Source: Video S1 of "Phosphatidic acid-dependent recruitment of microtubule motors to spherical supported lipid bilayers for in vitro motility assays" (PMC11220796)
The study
The authors coat latex beads with a lipid membrane of chosen composition (spherical supported lipid bilayers, SSLBs), let the membrane pick up motor proteins from a cell extract fraction, and test in vitro how membrane lipids affect motor-driven transport on microtubules.

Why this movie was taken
It is an example of a free run for the membrane made only of phosphatidylcholine (PC); its counterpart has 95 mol % PC plus 5 mol % phosphatidic acid. The bead is 500 nm in diameter and was incubated with ATP releasate (motor-enriched fraction) from Dictyostelium. Microtubules polymerized in vitro are stuck to the coverslip; 1 mM ATP is present. An optical trap holds a bead against a microtubule and is switched off once it starts to move. Single panel, differential interference contrast, no fluorescent marker. Acquired at 30 frames per second; no clock printed. Scale bar 1 µm. Two beads are in view; the paper does not say which is the subject or mark microtubule polarity here.

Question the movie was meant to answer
How does a PC-coated bead carrying Dictyostelium motors behave on a microtubule without the trap?

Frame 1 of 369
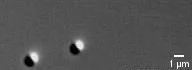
Each bead here is a stripped-down artificial organelle: a 500 nm latex core wrapped in a phosphatidylcholine (PC) bilayer that has been allowed to collect motors from Dictyostelium. The motor fraction is made by ATP release: kinesins and dynein grip microtubules tightly without ATP and let go when it is added, so the fraction is rich in both, along with any adaptors that come with them. In the assay, a motor held on the bilayer binds a microtubule fixed to the coverslip and hydrolyses ATP to step, kinesins mostly toward the plus end and dynein toward the minus end. PC is zwitterionic, with no net charge, so this membrane tests which motors attach, and how well they pull, without an acidic lipid such as phosphatidic acid to recruit them.

Two separate beads sit about 5 µm apart, each seen as a paired bright and dark lobe because differential interference contrast reports refractive-index gradients; this blurs them beyond their true size. No microtubule can be made out, even in the close-up, so the track will have to be inferred from a bead's path. A single frame cannot show whether either bead is attached, trapped or already moving, and the motors themselves are invisible.

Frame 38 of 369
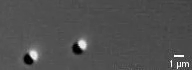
The right-hand bead has probably begun to be pulled by a motor. For the first second it holds to within about 0.01 µm, far steadier than a free 500 nm bead could be. It then shifts about 0.27 µm away from its neighbour between frames 30 and 38, at roughly 1 µm/s. That is within the range of kinesin or dynein stepping at 1 mM ATP, but too short a move to rule out slack in a tether or release from the trap. Without known polarity, direction cannot name the motor.

The left bead glides 0.2 to 0.25 µm, stays put, jumps half a micrometre between frames 22 and 24 and then slides again, yet between moves it fluctuates by only a few nanometres. A loosely tethered bead would jitter visibly, so it is probably stuck to the glass and the stage is being nudged. The right bead ignores these moves, so the trap, rather than a rigid bond to the microtubule, most likely holds it through the first second. Its own shift is not stage drift, since the left bead slides about 0.2 µm the other way along the course at the same time.

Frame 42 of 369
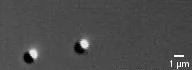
The right-hand bead is now being carried steadily, which fits a motor on its PC membrane stepping along a microtubule. It advances in every frame, always away from its neighbour, covering about 0.2 µm in 0.13 s with little sideways motion. A free bead would jitter by a similar amount within one frame, in any direction. The bead has now gone nearly 0.5 µm the same way, which makes a snap on trap release or tether slack less likely.

The left bead still slides smoothly, by about 0.13 µm across the course, as expected if it is stuck to a stage that is settling. Measured against it, the right bead moves at about 1.5 µm/s here and at nearly the same speed in the previous interval, so its apparent acceleration probably owes something to the stage. The field also dims over these frames, which might mark the trap light going off or a camera adjustment.

In other work, Dictyostelium kinesin-3 (Kif1, the Unc104 relative) and kinesin-1 (Kif3) move stripped organelles at 2.6 and 1.9 µm/s (PMC7140473), and mainly dynein-driven phagosomes move at about 1.4 to 1.5 µm/s (PMC5954897), so speed does not identify the motor.

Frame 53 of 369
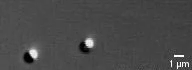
The motor or motors on the right-hand bead keep pulling it along the same line, but in bursts. The bead advances about 0.3 µm by frame 46, nearly stalls until frame 51 (about 0.17 s), then gains another 0.15 µm by frame 53. The net gain is about 0.5 µm in 0.37 s, an average near 1.4 µm/s, with little sideways movement. During the stall the bead neither falls back nor wanders off, so something still holds it, probably a motor bound to the microtubule. A waiting motor, a handover between motors or a brief snag could cause this, as could the bead swinging on a flexible tether while the motor steps steadily; one short stall cannot separate them.

The left bead now stays put to within a few nanometres, whereas a free bead would typically spread by more than half a micrometre in this time. It fluctuated almost as little between its earlier moves, which supports a bead stuck to the glass and a stage that has now come to rest. From here it serves as a fixed reference for the right bead.

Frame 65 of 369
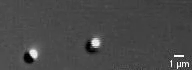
The motors on the right-hand bead keep it on course, carrying it another 0.6 to 0.65 µm in 0.4 s, about 1.6 µm/s. The total run is now close to 1.6 µm, all away from its neighbour, which effectively excludes recoil of a tether or release from the trap.

Progress remains uneven: the bead slows over frames 55 to 61, hardly advancing in the last 0.07 s of that stretch, then speeds up again. It also sways roughly 0.15 µm across its path and partly back, which favours a bead swinging on flexible motor linkages, perhaps around the microtubule, as one source of the uneven motion; real motor pauses remain possible. Drag from water at this speed should be only hundredths of a piconewton, far below the piconewton forces motors produce, so it is unlikely to explain the slowing. This distance could come from one processive motor or several sharing the bead.

The left bead does not move, supporting firm attachment and ruling out stage drift.

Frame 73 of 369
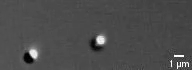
The motors keep the right-hand bead running with no obvious stall this time: it gains about 0.5 µm along its course in 0.27 s, close to 1.9 µm/s, bringing the run to roughly 2.1 µm. That is somewhat faster than the earlier average, but the interval is short and bead sway adds error, so it need not mean that a different motor has taken over.

The bead holds its line until about frame 70, then shifts 0.25 to 0.3 µm to one side by frame 73 while still moving forward. A bead of 250 nm radius on flexible motor linkages could swing this far around a microtubule, so sway remains the simplest reading. A curve in the track or a switch to a crossing microtubule would also fit; if the bead keeps to the new line or heading, those become more likely.

The left bead remains fixed, so the sideways shift is not stage drift.

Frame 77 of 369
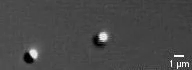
The motors keep hauling the right-hand bead forward without a pause: it gains about 0.25 to 0.3 µm away from its neighbour in 0.13 s, roughly 2 µm/s. The run is now near 2.4 µm, and forward progress is fairly even from frame to frame.

The bead also moves about 0.3 µm across its course, with more than half of that coming between frames 76 and 77. That last sideways jump, around 0.2 µm in one frame, would need some 6 µm/s, well above the forward pace and too fast for ordinary motor stepping. Thermal motion could easily move a 500 nm bead that far if its motor linkage is loose, so swinging around the attachment remains the better explanation. A bend in the microtubule or a switch to a crossing one could still add to it, and a lasting new heading would support either; interlaced scan lines make single-frame positions approximate.

The left bead stays fixed, so stage drift is excluded.

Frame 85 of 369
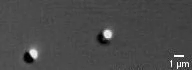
The motors are now carrying the right-hand bead on a new heading, which a swing alone explains poorly. The bead slips back slightly between frames 77 and 78 as it reverses about 0.1 µm of its last sideways jump, so sway on a flexible attachment accounts for that part. It then moves forward and sideways together, gaining about 0.5 µm in 0.27 s, 1.7 to 1.9 µm/s, and bringing the run to nearly 3.0 µm.

Since frame 70 the path has run fairly straight at roughly 45°, against 13° or less before, and has taken the bead about 0.7 µm to one side. A bead of 250 nm radius on motor linkages of up to about 0.1 µm could shift about that much only by swinging from one flank of the microtubule right over to the other. A bend in the track or transfer to a crossing microtubule is therefore at least as likely.

In other assays single kinesin-1 runs average 0.8 µm and the kinesin-3 KIF1A about 3 µm (PMC9871336), so this distance suggests a processive kinesin-3, or several motors sharing the load. The left bead stays fixed.

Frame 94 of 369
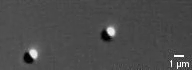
The motors bring the right-hand bead onto a new straight course and then slow down. Up to frame 89 the bead still moves obliquely, about 0.2 µm sideways and 0.15 µm forward at near full speed; after that it goes mostly forward, at about 1.3 µm/s and falling. It covers about 0.43 µm in 0.3 s, bringing the run to about 3.4 µm, with no slip back.

The bead has now moved about 0.9 µm sideways since frame 70 and points along a line almost parallel to its original one, some 0.65 µm to the side. That total is more than a bead this size should manage by swinging alone, so a bend in the track or a transfer to another microtubule probably contributed. Swinging from one flank of the same microtubule to the other could supply much of it.

The bead's two lobes also change, from a round bright lobe wrapped by the dark one to an evenly split pair like the fixed bead's. This may mean the bead came down nearer the glass, as swinging around the microtubule would predict, but motion and interlacing also distort its shape. Modest slowing over 0.3 s need not mean a change of motors.

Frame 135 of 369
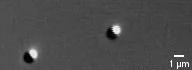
The motors on the right-hand bead stop for about 1.1 s and then resume the run in the same direction. From frame 94 to 128 the bead's forward position changes by less than 0.1 µm. It then gains about 0.5 µm by frame 135, just over 2 µm/s, bringing the run to about 4.0 µm. The slowing in the last note was probably the lead-in to this pause.

The grip changes within the stop. Up to about frame 116 the bead fluctuates by only a few nanometres, as steadily as during its first second, so it is held more tightly than by one flexible motor linkage. From frame 117 it rocks across its course, over a range of nearly 0.2 µm, while still making no headway. It sets off about 0.3 s later. A tight contact thus lets go first and the run resumes afterwards, which fits brief sticking to the glass, or extra or opposing motors detaching until the pulling motors are free. No reversal is seen to favour a tug-of-war. The left bead remains fixed.

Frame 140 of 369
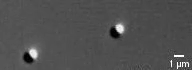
The motors have come out of the 1.1 s stop working at full pace: the right-hand bead gains another 0.35 µm or so in 0.17 s, about 2 µm/s, along the same general course, bringing the run to roughly 4.3 µm. Returning to its earlier top speed and direction suggests that the same kind of motor is pulling and that whatever held the bead let go completely, as a brief snag or extra motor grip would. A lasting opposing load is less likely.

Most of the gain comes between frames 136 and 137 and between 139 and 140, with less headway between. These bursts are far larger than the 8 nm steps common to kinesins and dynein, so they probably reflect bead swing on its linkage, with interlacing adding timing error.

The lobes look evenly split in the slower frames although the run continues, so that look alone does not show that the bead is stuck. The left bead stays fixed.

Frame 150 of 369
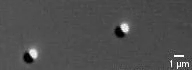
The motors on the right-hand bead now pull it smoothly: it gains about 0.5 µm in 0.33 s, averaging 1.4 to 1.5 µm/s, and the run reaches roughly 4.8 µm. It starts slowly, near 0.9 µm/s up to frame 142, then builds to about 1.7 µm/s from frame 145 on, with no stall or slip back. The return to the speed seen before the long pause suggests that the same kind of motor is still pulling.

Sideways movement stays under about 0.1 µm, far less than in the middle of the run. The bead is therefore probably held on a shorter or stiffer linkage, or by more than one motor, or it lies against the glass beside the microtubule. Steady holding is thus compatible with running, so the tight phase of the 1.1 s pause need not have come from extra motors. The left bead stays fixed.

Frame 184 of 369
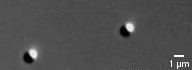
The motors keep the right-hand bead moving the same way, but now in small advances separated by near-stops. It gains only about 0.5 µm in 1.1 s, roughly 0.45 µm/s or a third of its last pace, bringing the run to about 5.3 µm. It moves 0.2 µm by frame 156, barely advances by 161, gains another 0.15 to 0.2 µm by 167, then almost stops until 178 (about 0.4 s) before edging forward by 184. A backward shift of about 0.03 µm within the stop is too small to call a reversal.

Sideways movement stays mostly below about 0.1 µm, so the bead remains closely held, although it begins to rock from about frame 172, shortly before it moves on. Repeated stopping and restarting is more like intermittent resistance than a steadily slower motor: brief sticking to the glass, extra motors gripping the microtubule, or opposing motors engaging. The frames cannot separate these, and ATP depletion is unlikely from 1 mM. The left bead stays fixed.

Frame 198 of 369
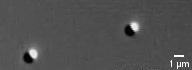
The motors on the right-hand bead creep forward and then spring ahead, as if the resistance suggested in the last note is giving way. The bead gains close to 0.5 µm in 0.47 s, about 1 µm/s, on the same general course, bringing the run to roughly 5.8 µm. It edges forward about 0.1 µm by frame 186, slows to roughly 0.4 to 0.5 µm/s until 193 and quickens slightly by 196, with no slip back. It then jumps 0.2 to 0.25 µm by frame 198.

That burst, over 3 µm/s, outpaces the run's sustained 1.5 to 2 µm/s, so stepping alone probably does not explain it. A motor that steps on while its bead is held would stretch its linkage, and the bead would recoil forward when a sticky contact or opposing motor lets go. Thermal swing could add to this, and interlacing makes the two-frame speed uncertain. Sideways movement stays small, and the left bead remains fixed.

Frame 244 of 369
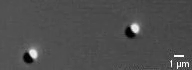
The motors on the right-hand bead lose ground in one quick slip and then stop making headway, but do not let go. The bead gains about 0.2 µm by frame 206, bringing the run to about 6.0 µm, and holds until 211. It then drops back about 0.15 µm in a single frame and roughly 0.2 to 0.25 µm within four frames. A fall this fast is recoil rather than backward stepping, probably a leading motor or stretched linkage letting go and leaving the bead on an attachment farther back.

From there its forward position stays within a few hundredths of a micrometre, but it swings rapidly and repeatedly across its course, over a range of up to about 0.35 to 0.4 µm, as in its return toward the line by frame 242 and partial swing out again by 244. A free bead would typically wander one to two micrometres in this second, so it is still tethered, but far more loosely than in the tight part of the 1.1 s stop. One anchor point, with the bead rocking around the microtubule, fits best; repeated quick returns argue against slow movement along a crossing microtubule.

The bound motor could be waiting at a microtubule end or an obstacle. The left bead remains fixed, excluding stage drift.

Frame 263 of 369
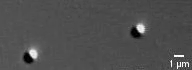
The motors on the right-hand bead break out of a stop of about 1.7 s and resume the run in the same direction. The bead gains less than 0.1 µm up to frame 257, then about 0.3 µm by 260 and another 0.2 µm by 263, leaving it roughly 6.3 µm from its start.

This makes the microtubule end I suggested earlier unlikely, unless another microtubule continues the route. An obstacle that was bypassed, a sticky contact or a transient opposing motor fits better. The restart averages about 2.5 µm/s over 0.2 s, somewhat above the sustained pace, so recoil of a stretched linkage may add to stepping; interlacing limits the precision.

The bead also sways 0.15 to 0.2 µm across its course and back, before and during the restart. It therefore remains on a flexible attachment, and the sideways shift in the last note was probably swing rather than a switch of track. The left bead stays fixed.

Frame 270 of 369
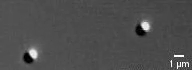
The motors on the right-hand bead have fully recovered from the stop and are stepping at the top of this run's speed range. The bead gains about 0.5 µm in 0.23 s, a little over 2 µm/s, in the same general direction, leaving it roughly 6.8 µm from its start. It begins near 1.2 µm/s up to frame 265, then moves at about 2 to 2.5 µm/s to frame 270, with no stall or slip back.

Since the restart the bead has covered about 1 µm, too far for a stretched linkage to supply by recoil, so recoil can have helped only at the first release. Return to full speed after a second long stop again suggests that the hindrance was temporary and that the same kind of motor is pulling. Sideways drift is only about 0.1 µm, within the bead's usual sway. The left bead remains fixed.

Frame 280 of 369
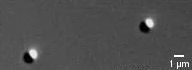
The motors on the right-hand bead keep the run going, but unevenly. The bead gains about 0.45 to 0.5 µm in 0.33 s, averaging 1.4 to 1.5 µm/s, and is now roughly 7.3 µm from its start. It advances less than 0.1 µm up to frame 273 (0.1 s), moving about 0.15 µm across its course instead. It then covers some 0.3 µm by frame 277, near 2.4 µm/s, and slows to about 1 µm/s by 280.

That sideways motion brings the bead back onto the straight line it followed before the second long stop, to within a few hundredths of a micrometre. Its excursion of up to about 0.45 µm was therefore probably swing around one microtubule, and the same track continues past the stopping place.

The PC membrane has thus held working motors through a long run without acidic lipid in the coating. In other work, kinesin-3 Unc104 binds vesicles through a PH domain that prefers phosphoinositides; here motors probably attach by weaker lipid contacts, adaptors or adsorbed proteins. The left bead remains fixed.

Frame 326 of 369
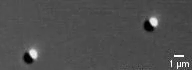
The motors on the right-hand bead slow down and then come almost to a halt, a third long stop in the run. The bead gains about 0.3 to 0.35 µm by frame 295, roughly 0.65 µm/s, or less than half its recent pace. It then creeps forward by only about 0.05 µm over the next second, close to the measuring limit. It is now about 7.6 to 7.7 µm from its start.

Sideways movement stays within a few hundredths of a micrometre during the halt, whereas a free bead would typically wander around a micrometre. This resembles the tightly held 1.1 s pause rather than the second long stop, when the bead swung loosely. Several motors gripping the microtubule, opposing motors or a sticky contact with the glass could hold it this way; with no backward run, the frames cannot choose between them. A microtubule end is also possible, and a restart along the same course would argue against it. The left bead remains fixed.

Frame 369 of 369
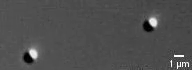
The motors do not restart the run: the right-hand bead stays bound but makes no lasting progress, now stopped for about 2.5 s, the longest halt in the movie. It edges forward by roughly 0.05 µm up to frame 340, then slips back by 0.1 to 0.15 µm, mostly before frame 355, and stays there, ending about 7.6 µm from its start. The slip is real, since the left bead stays fixed, but too short to be minus- versus plus-end transport in reverse. Relaxation of a stretched linkage, partial loss of grip, or a brief pull by an opposing motor would each fit. A microtubule end remains possible, as does sticking to the glass.

Overall, motors on this PC membrane carried the bead one way for over 7 µm, at 1.5 to 2 µm/s between stops but only about 0.7 µm/s with stops included. Acidic lipid is therefore not needed for a long run; whether it changes speed or pausing needs the phosphatidic acid comparison.

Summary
The bead is a minimal artificial organelle: motors from Dictyostelium, held on a PC bilayer, use ATP to step along a microtubule that is itself not visible here. The right-hand bead was restrained for about 1 s, then travelled away from its neighbour, ending about 7.7 µm from its start at 12.3 s. Trap release was not marked. The right bead ignored what look like small stage moves in the first second, so the trap probably held it then; the field dims at 1.2 to 1.5 s, which might mark the trap going off.

Its motors pulled at roughly 1.5 to 2 µm/s between interruptions. Between about 2.3 and 3 s the bead moved about 0.9 µm sideways while running, then took up a straight course nearly parallel to its first. It stalled for about 1.1 s (3.1 to 4.2 s), crept in small advances around 5 to 6 s, and stalled again for about 1.7 s (6.8 to 8.5 s), slipping back 0.2 to 0.25 µm early in that stop. Both times it restarted in the same direction. It slowed from 9.3 s and stayed nearly halted from about 9.8 s, slipping back 0.1 to 0.15 µm without restarting. It never wandered off like a free bead. The left bead shifted smoothly during the first 1.4 s, probably because it is stuck to a stage that was being moved, then stayed fixed, so stage drift cannot explain the run.

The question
The movie answers this partly. One PC-coated bead makes a long, one-way but interrupted run, averaging about 0.7 µm/s with stops included, and stays attached through every halt. Frames 38 to 94, 128 to 150 and 257 to 280 show the running; frames 94 to 128, 206 to 257 and 295 to 369 show the stops. Acidic lipid in the coating is therefore not required for motors to attach and carry a bead several micrometres.

The movie does not show which motor pulls, how many, or toward which microtubule end. It is one run, the track is unseen, and the run ends with the bead still bound, so run length to detachment is unknown. The bead in the companion film also runs about 7 µm one way, at about 2.5 µm/s at first, with stalls. One bead of each cannot show whether phosphatidic acid changes speed or pausing, which needs many beads of both kinds. The file's identity as the PC film is also not fully certain.

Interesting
1. The motors stop for seconds without letting go, then resume at full speed. This could mean opposing motors, extra bound motors, track obstacles or glass sticking. In other work, vesicles carrying dynein and kinesin-3 pause more often than single-motor ones but run at unchanged speed, while dynein-only vesicles also pause (PMC10662051), so the pattern fits opposing motors without proving them. The stops are certain; the cause is not. Tests: inhibit dynein or deplete a kinesin, visualise the microtubules, and see whether different beads stop at the same places.

2. The bead's attachment varies. It fluctuates by only a few nanometres early in the first stop and through the third, but rocks over up to about 0.4 µm in the second. In the first stop it begins to rock about 0.3 s before it moves off, as if a tight contact lets go first. The number of engaged motors may change as motors slide in the fluid bilayer. I am confident of the change in sway, much less of the cause. The large sideways shift at 2.3 to 3 s is probably more than swing, but a bend and a change of track cannot be told apart. Tests: track in three dimensions, vary motor density, and compare a gel-phase membrane.

3. Motors pull one way throughout, although the fraction probably contains both kinesins and dynein; the backward slips are recoil-sized. One type may dominate on PC, perhaps a fast kinesin-3 (Kif1/Unc104), the fast Dictyostelium kinesin-1 (Kif3) or dynein. The one-way run is clear; the identity is a guess. Tests: polarity-marked microtubules, motor immunoblots of PC beads, and fractions depleted of each kinesin.

